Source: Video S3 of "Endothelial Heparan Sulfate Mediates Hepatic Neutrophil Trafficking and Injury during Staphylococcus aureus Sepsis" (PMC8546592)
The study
The authors infect mice with S. aureus and examine the liver vessel surface and the immune cells there. They compare control mice (Ndst1f/fTie2Cre–) with mutants (Ndst1f/fTie2Cre+) lacking the enzyme Ndst1 in endothelial and myeloid cells, which leaves endothelial heparan sulfate undersulfated.

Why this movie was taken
It compares the two genotypes live, by time-lapse intravital confocal microscopy of the left liver lobe in anaesthetised mice. Two parts play one after the other, with title cards: part 1 control, part 2 mutant; each covers the first 60 min after infection. GFP-expressing S. aureus (green; 5 × 10^7 CFU) were injected into the bloodstream immediately after imaging began. Magenta is Ly6G antibody: strong signal marks neutrophils; weak signal is sinusoids and nonspecific tissue staining. One image every 90 s, shown at 12 frames/s. Scale bar 100 µm (given for Video S1, whose settings apply).

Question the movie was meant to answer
How do neutrophils and bacteria in the liver behave over the first hour of infection, and does this differ between genotypes?

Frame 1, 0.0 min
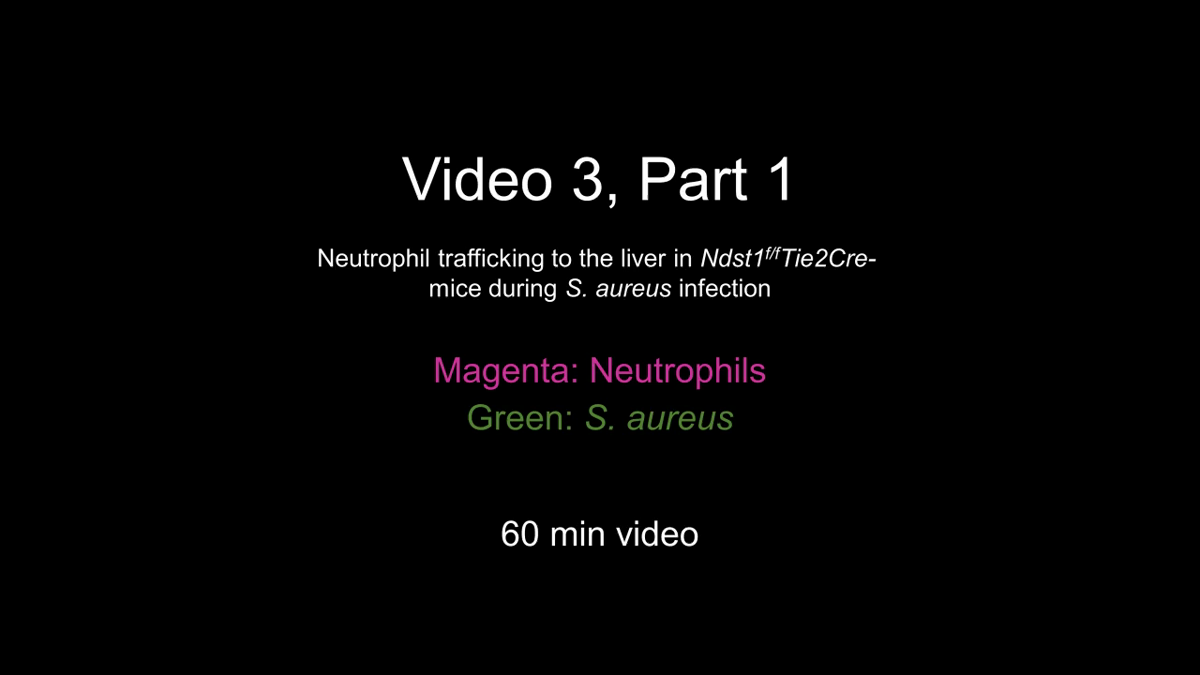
The liver sinusoids are slow, narrow, low-pressure capillaries between plates of hepatocytes, lined by fenestrated endothelium and patrolled from within by Kupffer cells. In other work, Kupffer cells catch most blood-borne *S. aureus* within minutes, and neutrophils then stop in the sinusoids, where adhesion relies less on selectin rolling than elsewhere and more on integrins, on CD44 binding to hyaluronan, and on physical narrowness. Endothelial heparan sulfate adds another layer: its sulfated chains can hold chemokines at the vessel wall and bind L-selectin, and they may also offer bacteria a binding site. Ndst1 starts this sulfation by replacing N-acetyl with N-sulfate groups on glucosamine, so its loss should weaken such interactions. Because Tie2Cre also deletes Ndst1 in myeloid cells, any difference could come partly from Kupffer cells or neutrophils themselves.

The experiment asks whether this changes how GFP-expressing bacteria lodge and how Ly6G-bright neutrophils gather and move in the first hour.

No tissue is visible yet: this title card announces the control part, Ndst1f/fTie2Cre–, with normally sulfated heparan sulfate. The liver's starting state, including how many neutrophils already sit in the sinusoids, has to be read from the first images, since bacteria are injected just after imaging begins.

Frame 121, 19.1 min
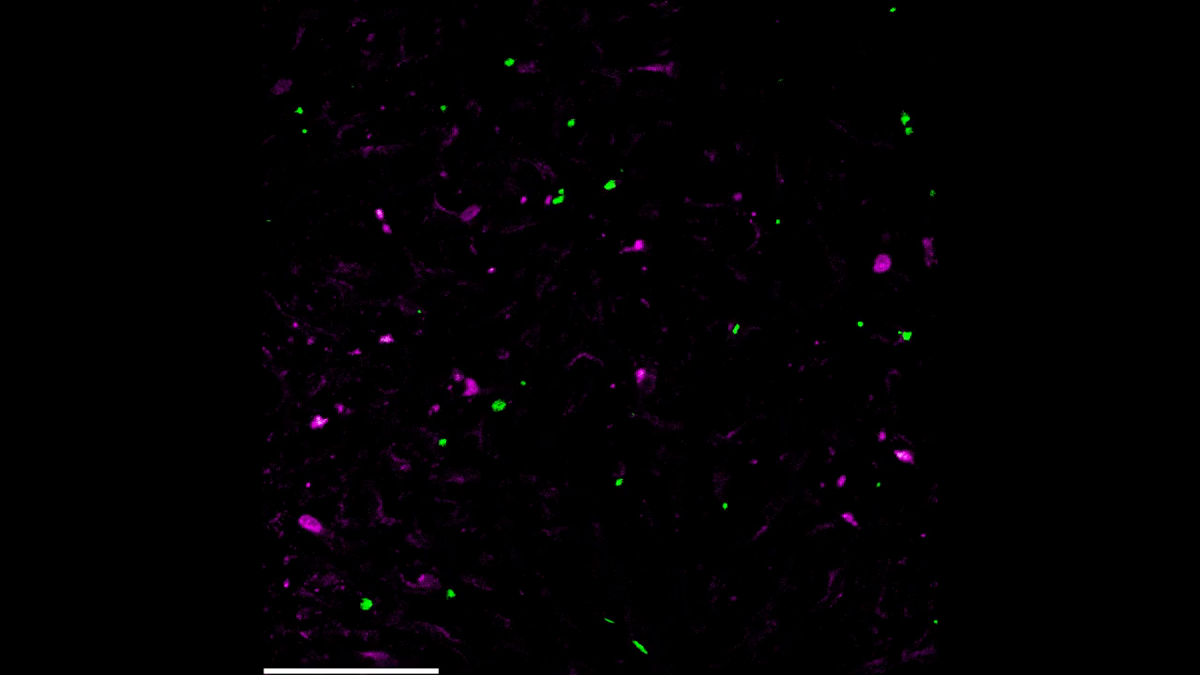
*S. aureus* has already reached this part of the control liver in the first image of its recording, so injection and early delivery are under way. Nearly 30 GFP-bright foci are spread across the field, from specks about 2 µm across to clumps of about 6–7 µm. Since one coccus is only about 1 µm wide, the larger foci must hold many bacteria. Some are probably being gathered by Kupffer cells, which in other work sequester most *S. aureus* at once (PMC4389265), but these cells are unlabelled and aggregates stuck in a sinusoid could look similar. One image cannot tell lodged bacteria from passing ones, and a thin streak low in the lobe looks like bacteria still in flow.

Neutrophils are sparse, with perhaps a dozen or so Ly6G-bright bodies of cell size. Some are rounded; others are drawn out or trail a thin tail, which suits cells crawling or squeezed within sinusoids, though movement is not yet shown. Most bacterial foci have no neutrophil beside them, and only a few touch small Ly6G-positive spots, so neutrophils are unlikely to be the main captors. Without a pre-infection image, newly recruited neutrophils cannot be told from residents.

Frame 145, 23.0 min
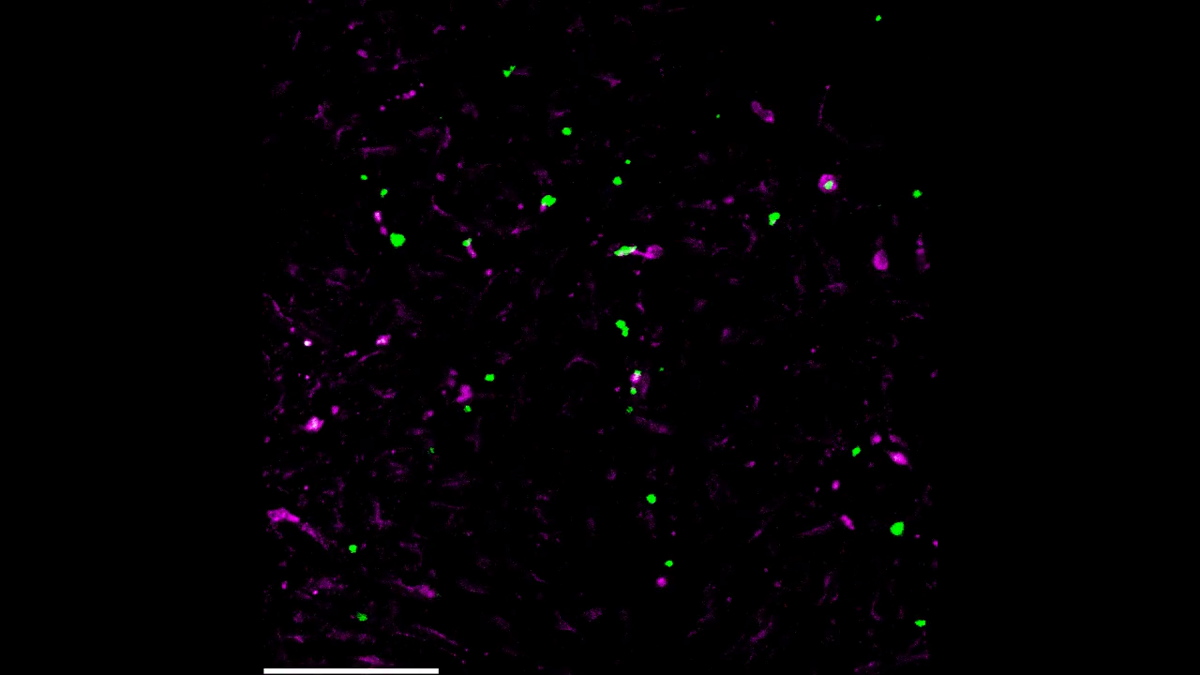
The control liver moves from passing bacteria to held ones over roughly its first 15 minutes. At first only about 13 of 29 foci keep their place from one image to the next; by the end about 26 of 30 do, as expected when capture outruns delivery. Several early foci, including one of the largest clumps, are gone by the next image, and elongated streaks come and go low in the lobe, probably bacteria carried by blood. Others arrive and stay: a large clump settles beside two small Ly6G-positive spots and remains there. Kupffer cells probably anchor many such foci, but they remain unlabelled.

Neutrophils share some of this load. At two Ly6G-bright cells, bacteria appear early and remain, and at one of them the GFP signal lengthens along the cell. Near the end, a newly visible neutrophil surrounds a focus like a ring, suggesting uptake, although overlap in depth could look similar. Another neutrophil changes from oval to elongated with a tail, consistent with crawling.

The last image brightens all Ly6G signal at once, sinusoids included, while the structures stay in place. That is probably an imaging change, so faint bodies revealed there are not evidence of recruitment.

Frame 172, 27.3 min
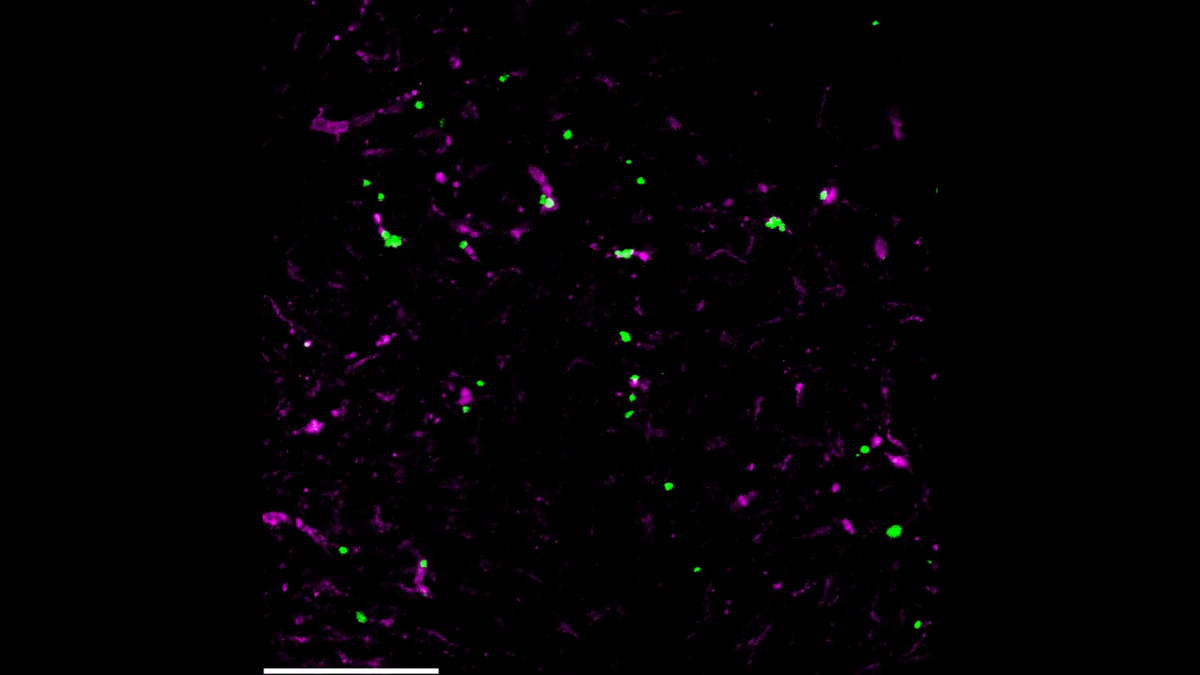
Neutrophils are joining bacteria that the control liver is already holding. One *S. aureus* clump stayed put without a neutrophil of cell size; then a Ly6G-bright cell appeared around it within one image step. That cell has since lengthened and trails away from the clump, whose GFP signal now shows separate lobes. Here the neutrophil came to captured bacteria, probably to engulf them, but it could have arrived by flow or by crawling from another depth. Elsewhere a large oval neutrophil shows for a single image only, so some cells pass without arresting. The ring-like neutrophil noted earlier kept its bacteria as it compacted, yet the GFP now sits at its edge, so attachment remains as plausible as uptake. Lower in the lobe, another neutrophil has stretched out with bacteria at its tip.

Most other foci hold firm, but three creep steadily by about 14–17 µm past stationary neighbours, roughly 1 µm per minute. Flowing blood should carry loose bacteria much faster, so unlabelled moving cells may be carrying them, or they may be slipping along the sinusoid wall. Two large clumps become more lobed, suggesting rearrangement by their holders rather than growth.

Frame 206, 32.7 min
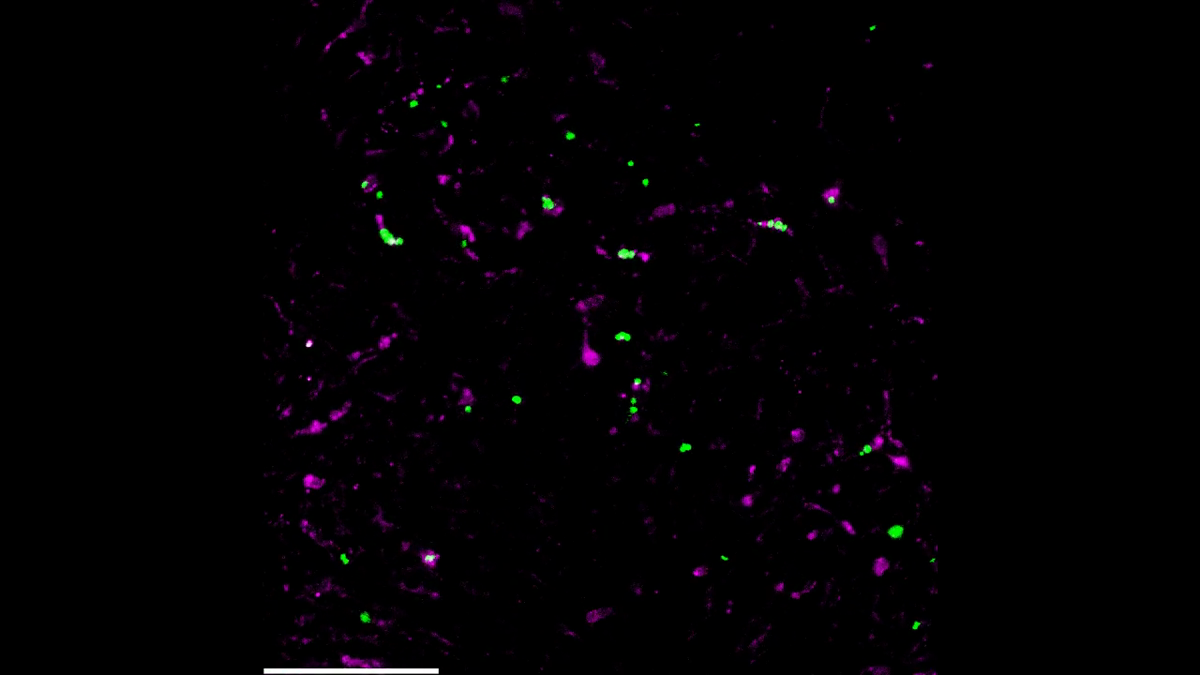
Neutrophils in the control liver are now searching as well as holding bacteria. The cell trailing from the *S. aureus* clump stretches into a body on a thin tether and moves off. The clump stays behind with a Ly6G-positive rim, either a second neutrophil or membrane left by the first. Contact therefore need not end in removal; something else, probably a Kupffer cell, may still anchor those bacteria.

Other contacts look more complete. The lower neutrophil with bacteria at its tip rounds up until GFP lies inside its outline, and the neutrophil whose bacteria sat at its edge again has them within its outline. Both favour uptake, though depth overlap remains possible. A bare focus gains a Ly6G-positive ring late in the interval.

Searching is unhurried at one site. A faint neutrophil comes into view early and holds its place for some 13 minutes; a bright body then appears there and advances about 25 µm over three image steps, trailing a thin tail that stays attached to the starting point. It passes a nearby clump without engaging it, so proximity alone does not ensure capture. It may be the same cell setting off or a second one arriving. Two bacterial foci creep a further 15–25 µm without visible Ly6G, fitting transport by unlabelled cells.

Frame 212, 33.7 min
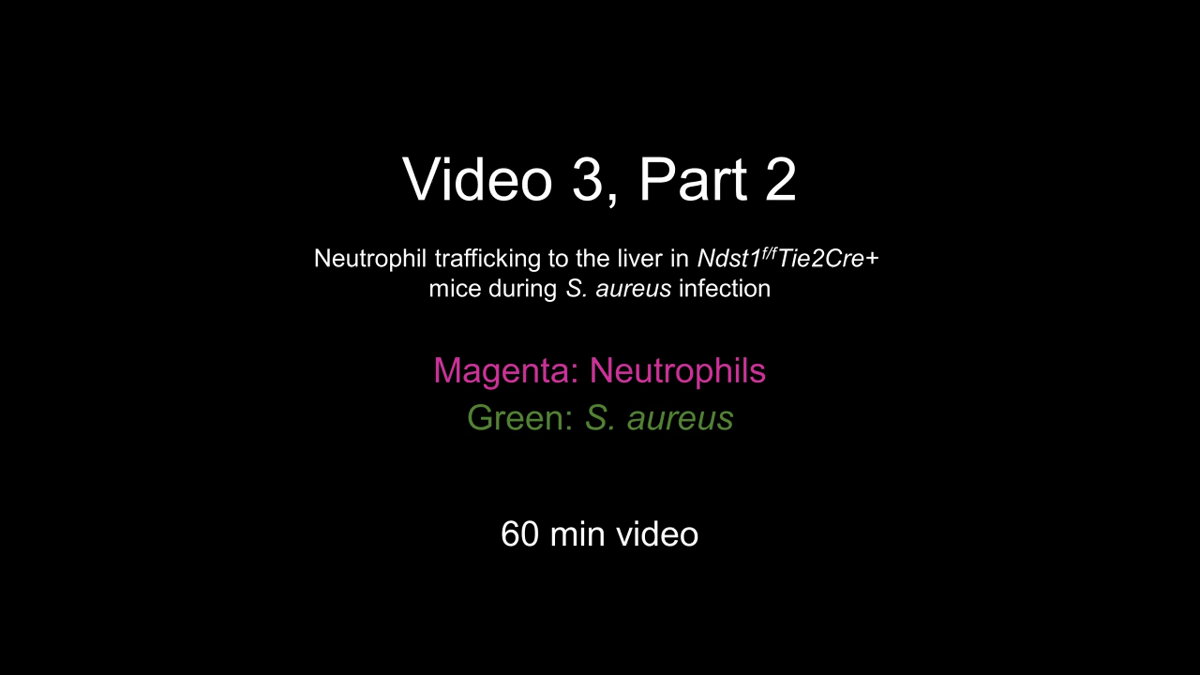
The control liver ends its recording, close to an hour after the first image, still holding *S. aureus* and probably with more neutrophils on site. The last control images are the same, so nothing new happens before the mutant's title card. They leave a baseline: just over 30 GFP foci, similar to the start, and perhaps 20–30 Ly6G-bright bodies of cell size instead of about a dozen. The sinusoid signal is about as strong as in the first image, which favours a real rise, but much of it came in with the earlier step in brightness across the whole field, so the size of the gain is uncertain. Roughly a quarter to a third of the foci touch or overlap Ly6G signal, while others, including one approximately 8 µm clump, remain bare. Retention therefore does not require a visible neutrophil at each site.

In Ndst1f/fTie2Cre+ mice, undersulfated heparan sulfate could reduce neutrophil arrest if it presents fewer chemokines or binds less L-selectin. Integrin or CD44 adhesion and Kupffer-cell capture might compensate. No mutant tissue is visible yet.

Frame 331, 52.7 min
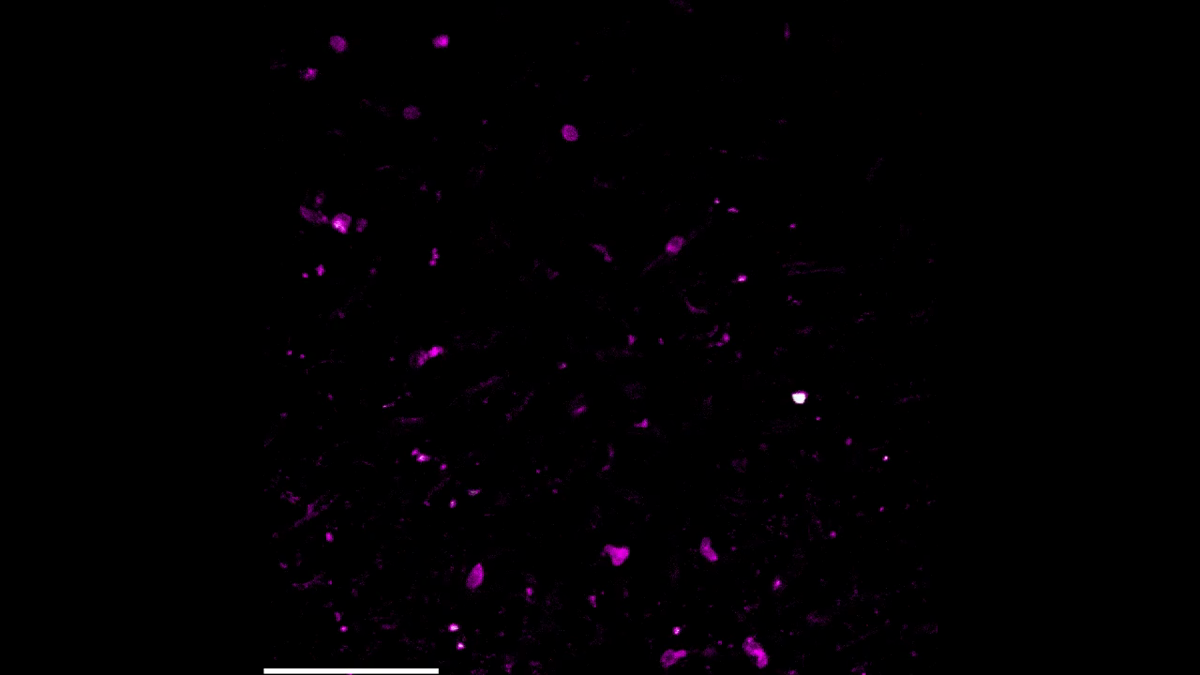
The mutant liver appears here before *S. aureus* has reached this field, or very soon after injection. No GFP-only foci are visible, whereas the first control image already held 25–30. Because injection followed the start of imaging, this difference probably reflects timing and cannot yet be read as failed capture. One compact body about 7 µm across is bright in both channels, as are the centres of a few small spots. These could be bacteria with Ly6G-positive cells, but autofluorescent material seems likelier at this stage.

About a dozen Ly6G-bright bodies of neutrophil size are already present, close to the early control count. Some are round and about 10 µm wide, while others are elongated or lobed. One lies in line with a faint streak, probably a sinusoid. Undersulfated heparan sulfate therefore does not prevent neutrophils from being in this liver, although a single image cannot separate adherent cells from passing ones. Infection-driven recruitment remains to be tested.

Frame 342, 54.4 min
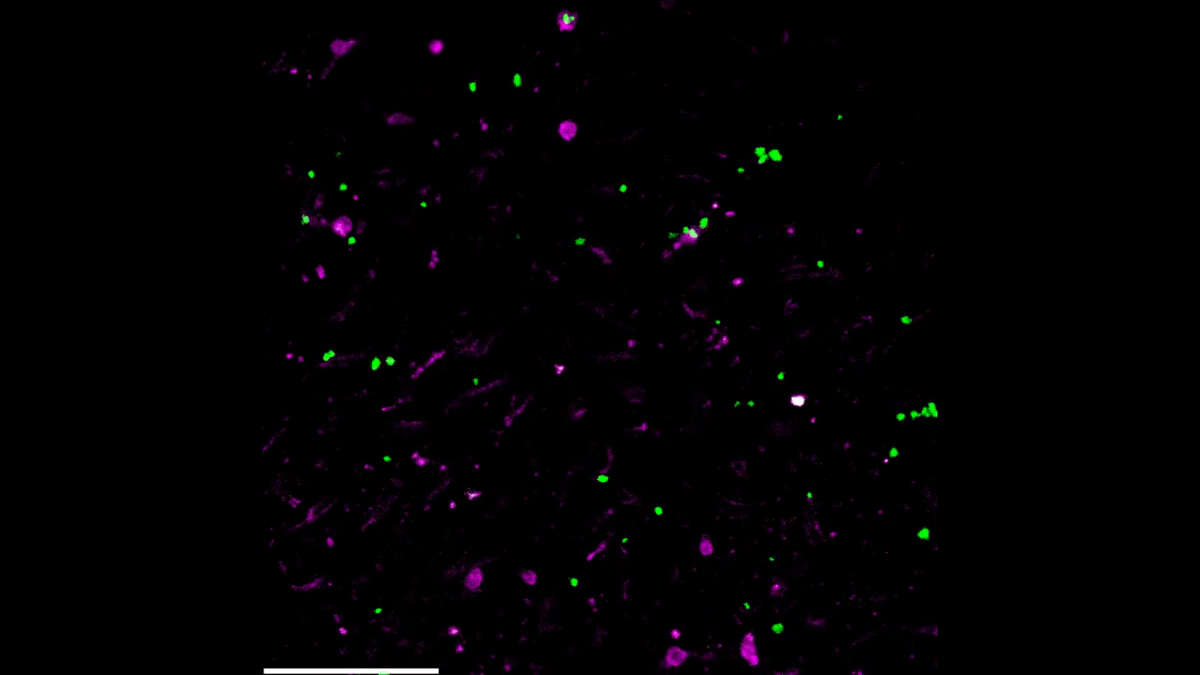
The mutant liver captures *S. aureus* promptly. Bacteria are absent in one image and spread across the field in the next, and about 25 of the first 31 foci are still in place one image later, while others appear only briefly. By the end, roughly 7 minutes after the first image, about 40 are visible, more than the 30 or so in the control field. Undersulfated heparan sulfate therefore does not prevent lodging here; unlabelled Kupffer cells are the probable captors, and with one field per genotype the higher number says little. Some foci become multi-lobed clumps within a few images, too fast for division alone, suggesting that more bacteria are collected at the same sites.

Neutrophils participate from the start. One already lying in a sinusoid gains bacteria at one end, then along its body, so contact needs no new recruitment, although an unseen Kupffer cell beside it could have made the catch. Another appears with bacteria at its edge, stretches with them at its tip, then rounds up with GFP inside its outline, favouring uptake. A third shifts and thins, probably crawling out of the plane, while many foci remain bare.

The compact dual-signal body stays unchanged, supporting autofluorescence.

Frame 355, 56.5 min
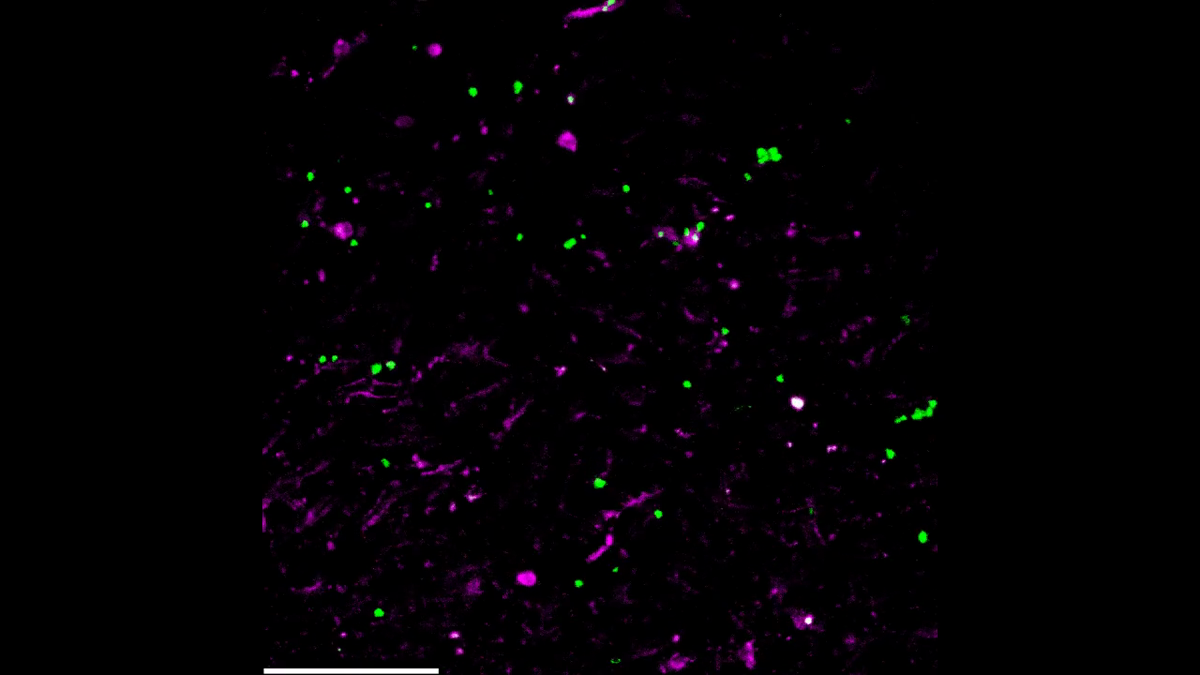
Neutrophils in the mutant liver now crawl and carry bacteria, so undersulfated heparan sulfate does not abolish either behaviour here. The upper neutrophil whose GFP lay inside its outline stretches to over 30 µm, and its *S. aureus* travels roughly 25 µm with its leading end toward the field's edge. This joint movement strengthens the case for uptake or firm attachment over chance overlap in depth. Elsewhere, a Ly6G-bright patch comes into view and extends progressively into a thin body, as expected of a neutrophil squeezing along a sinusoid.

One small bacterial focus creeps about 16 µm past steady neighbours, beside a Ly6G-positive elongated cell but not clearly within it, repeating the slow transport seen in controls. The larger clumps mostly stay anchored, probably by Kupffer cells.

Two lower neutrophils fade while others appear. Sinusoids brighten in the Ly6G channel at the same time, so more faint bodies become visible and the total gives no clear sign of net recruitment. A few GFP foci also dim or vanish; release, killing or movement out of the focal plane could each explain this.

